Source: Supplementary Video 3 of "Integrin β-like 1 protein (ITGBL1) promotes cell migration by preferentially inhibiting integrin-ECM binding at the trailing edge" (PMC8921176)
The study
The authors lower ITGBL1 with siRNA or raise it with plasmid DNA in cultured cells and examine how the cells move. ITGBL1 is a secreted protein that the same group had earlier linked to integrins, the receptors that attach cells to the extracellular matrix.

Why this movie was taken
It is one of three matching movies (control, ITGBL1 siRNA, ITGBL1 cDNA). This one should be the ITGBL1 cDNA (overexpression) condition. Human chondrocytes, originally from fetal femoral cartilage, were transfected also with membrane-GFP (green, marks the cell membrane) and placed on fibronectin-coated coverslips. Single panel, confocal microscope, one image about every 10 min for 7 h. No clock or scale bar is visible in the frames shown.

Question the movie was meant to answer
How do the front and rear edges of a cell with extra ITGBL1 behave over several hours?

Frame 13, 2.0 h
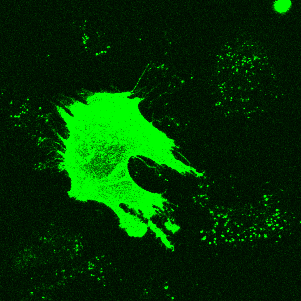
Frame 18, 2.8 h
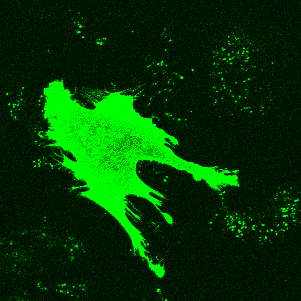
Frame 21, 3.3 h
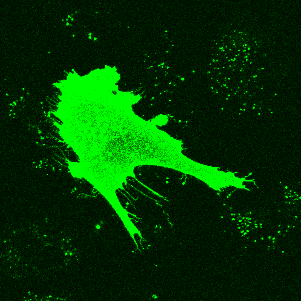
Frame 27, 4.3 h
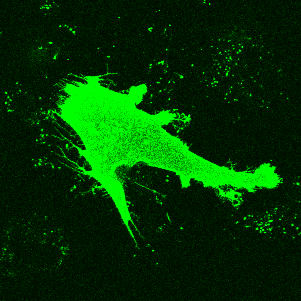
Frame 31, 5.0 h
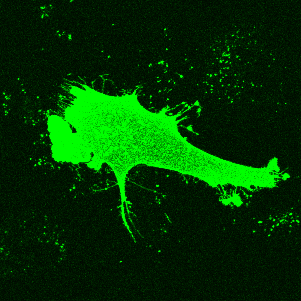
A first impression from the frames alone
Rear lobes seem to start out on retraction fibres or narrow necks, then join back to the body. Seen: at 2.2 h small lobes sit beyond the body edge, linked to it by thin strands. By 2.3 h they are part of one broad lobe with holes at its base. A lobe at 3.0 h is partly separated from the body by a gap, and the large 5.0 h lobe is widest far from the body, with dark gaps at its base that are filled by 5.2 h. An ordinary lamella advances as one sheet from the body margin. Inference: retained fibres may act as remote nucleation sites that refill with membrane and cytoplasm, spread on fibronectin and zip back to the body. The 10 min interval could hide a normal base-first start, and a pressure-driven lobe on a narrow neck is also possible.

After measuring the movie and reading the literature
Rear lobes probably regrow from the cell edge
In one cell, lobes reappear at the retreating side with real gaps at their bases; the three largest each followed a smaller lobe already joined to the cell edge, so a start out on leftover fibres is unlikely, although no lobe was caught at its very start.

No lobe in this movie was caught at its very start, and no actin, adhesion or depth signal exists. The mechanism is therefore untested; what follows concerns the rear lobes of one cell.

As this cell retreats from its left side, it puts lobes out again over ground it has just left, where retraction fibres remain. The first reader saw gaps at their bases and proposed that lobes begin on the fibres and then join the body.

The gaps are real: notches in frame 14, a hole in frame 15, a slit in frame 19, and in frame 31 a gap close to background that is filled 10 min later. Yet most bases are broad. The frame 31 lobe is about 30 px across on a path of at least 25 px. For all three of the three largest lobes (frames 15, 20, 31), a smaller lobe joined to the body stands at the same site one frame earlier. Of ten new regions on the retreating left flank, two are necked by path/diameter.

Several results point the other way. The frame 14 precursor is itself constricted, and its notches lie where frame 15 has its hole. Over the whole movie 20 of 98 regions are necked, against 1 of 50 in control and 2 of 58 in siRNA. Fibre-rich edge extends more in this cell (mean z 0.79, SE 0.23), though not in the other two. Distal starting is thus unlikely rather than excluded, about 15%. Marginal re-protrusion is about 65%.

Swellings on truly thin threads occur elsewhere, on the tail and the upper-right flank. Two tail steps move outward at 0.8-1.0 um/min if each pair is one object, rather like neurite actin waves at 2-3 um/min. But after frame 37 the widest point stays or moves back, so waves are a weak reading.

The paper prints this cell in Fig. 2b, with the notched lobe at 5 h, but measures only trailing-edge area and length; the text read does not describe the lobes. Base-first lamellipodia overrunning adherent filopodia and daughter cells respreading along retraction fibres are known.

Verdict: real gaps, unsupported mechanism, and probably ordinary re-protrusion from the margin. One cell per condition, saturated signal and 10 min sampling allow no claim about ITGBL1 or about chondrocytes in general.

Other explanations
1. Distal start on retained fibres, then joining back (first reader): about 15%. For: notched frame 14 lobes; a swelling at the outer end of a strand near (60,108) in frame 14, inside the next frame's lobe; the fibre link here. Against: in frame 13 a tapered body spike ended at that place, so the swelling can be a remnant; precursors touch the body in 3 of 3; no fibre link in 2 of 2 other cells.
2. Pressure-driven bleb on a neck: about 8%. For: smooth outlines in frames 30-31. Against: lobes turn jagged and leave fibres (frames 16, 32), as adherent lamella does; thickness is hidden by saturation.
3. Gaps as optical-section or threshold effects of a folded sheet, as the whole account: about 12%. A gap near background shows no membrane in that slice, not none above it.
4. Tail swellings, frames 33-39, a separate event: outward-moving packets like actin waves, or passive cytoplasm flow or beading. For: widest row moves 187 to 212 px (frames 33-34) and 194 to 214 px (36-37); a bead at the tip in 38-39. Against: in frame 35 the widest row stays at 213, and after frame 37 it goes back, 212, 204, 203, 202, 200, 203 px. Identity between frames is inferred.

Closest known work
Nearest, opened in passages: PMC4167701. In fibroblasts spreading on fibronectin, after a filopodium adheres the lamellipodium at its base advances along the shaft and overruns the adhesion. Same: base-first sheet over adherent thin extensions. Differs: filopodia at a spreading front, not retraction fibres at a rear.
PMC7614879 (passages): states that daughter cells respread along retraction fibres to reoccupy the mother's footprint. Differs: after mitosis, no lobe starting remotely.
PMC2639383 (passages): Arp2/3 spots moving both ways in filopodia, proposed as lamellipodial activity inside thin extensions; nearest to the remote-start idea, but in filopodia.
PMC4805541 (passages): actin waves run from neurite base to tip at 2-3 um/min and widen the shaft; nearest to the tail swellings, in neurons.
PMC8185649 (passages): WAVE complex at saddle-curved membrane and closing holes; relevant only to gap closing.
Listings only: PMC9950420, PMC7617726, retraction-fibre swellings and migrasomes; PMC3914813, transient lamellipodia.
Left as new: only that rear lobes of one chondrocyte re-cover a fibre-strewn footprint with gaps, a setting rather than a mechanism.

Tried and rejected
Count of thick lobes attached only by thin necks (opening radius 3): 18-21 detections here over three thresholds, 1-2 in control, and 60, 5 or 1-2 in siRNA as the threshold rises, because dense bright fibres fuse. Not used as evidence for an ITGBL1 effect: one cell per condition.
Base/maximum width: flags frames 18, 34 and 37 (ratios 0.06, 0, 0.48), all on thin processes, so it can find visible cases; but it misses frame 15, which path/diameter flags (0.49), so the two measures disagree there.
Hole counts: rejected, since fibres and noise over the nucleus also make holes.
Ten word searches of open papers; a missing match is weak evidence.
An earlier draft said that no precursor was found for the frame 15 lobe. That was wrong: frame 14 lobe A is at its base.

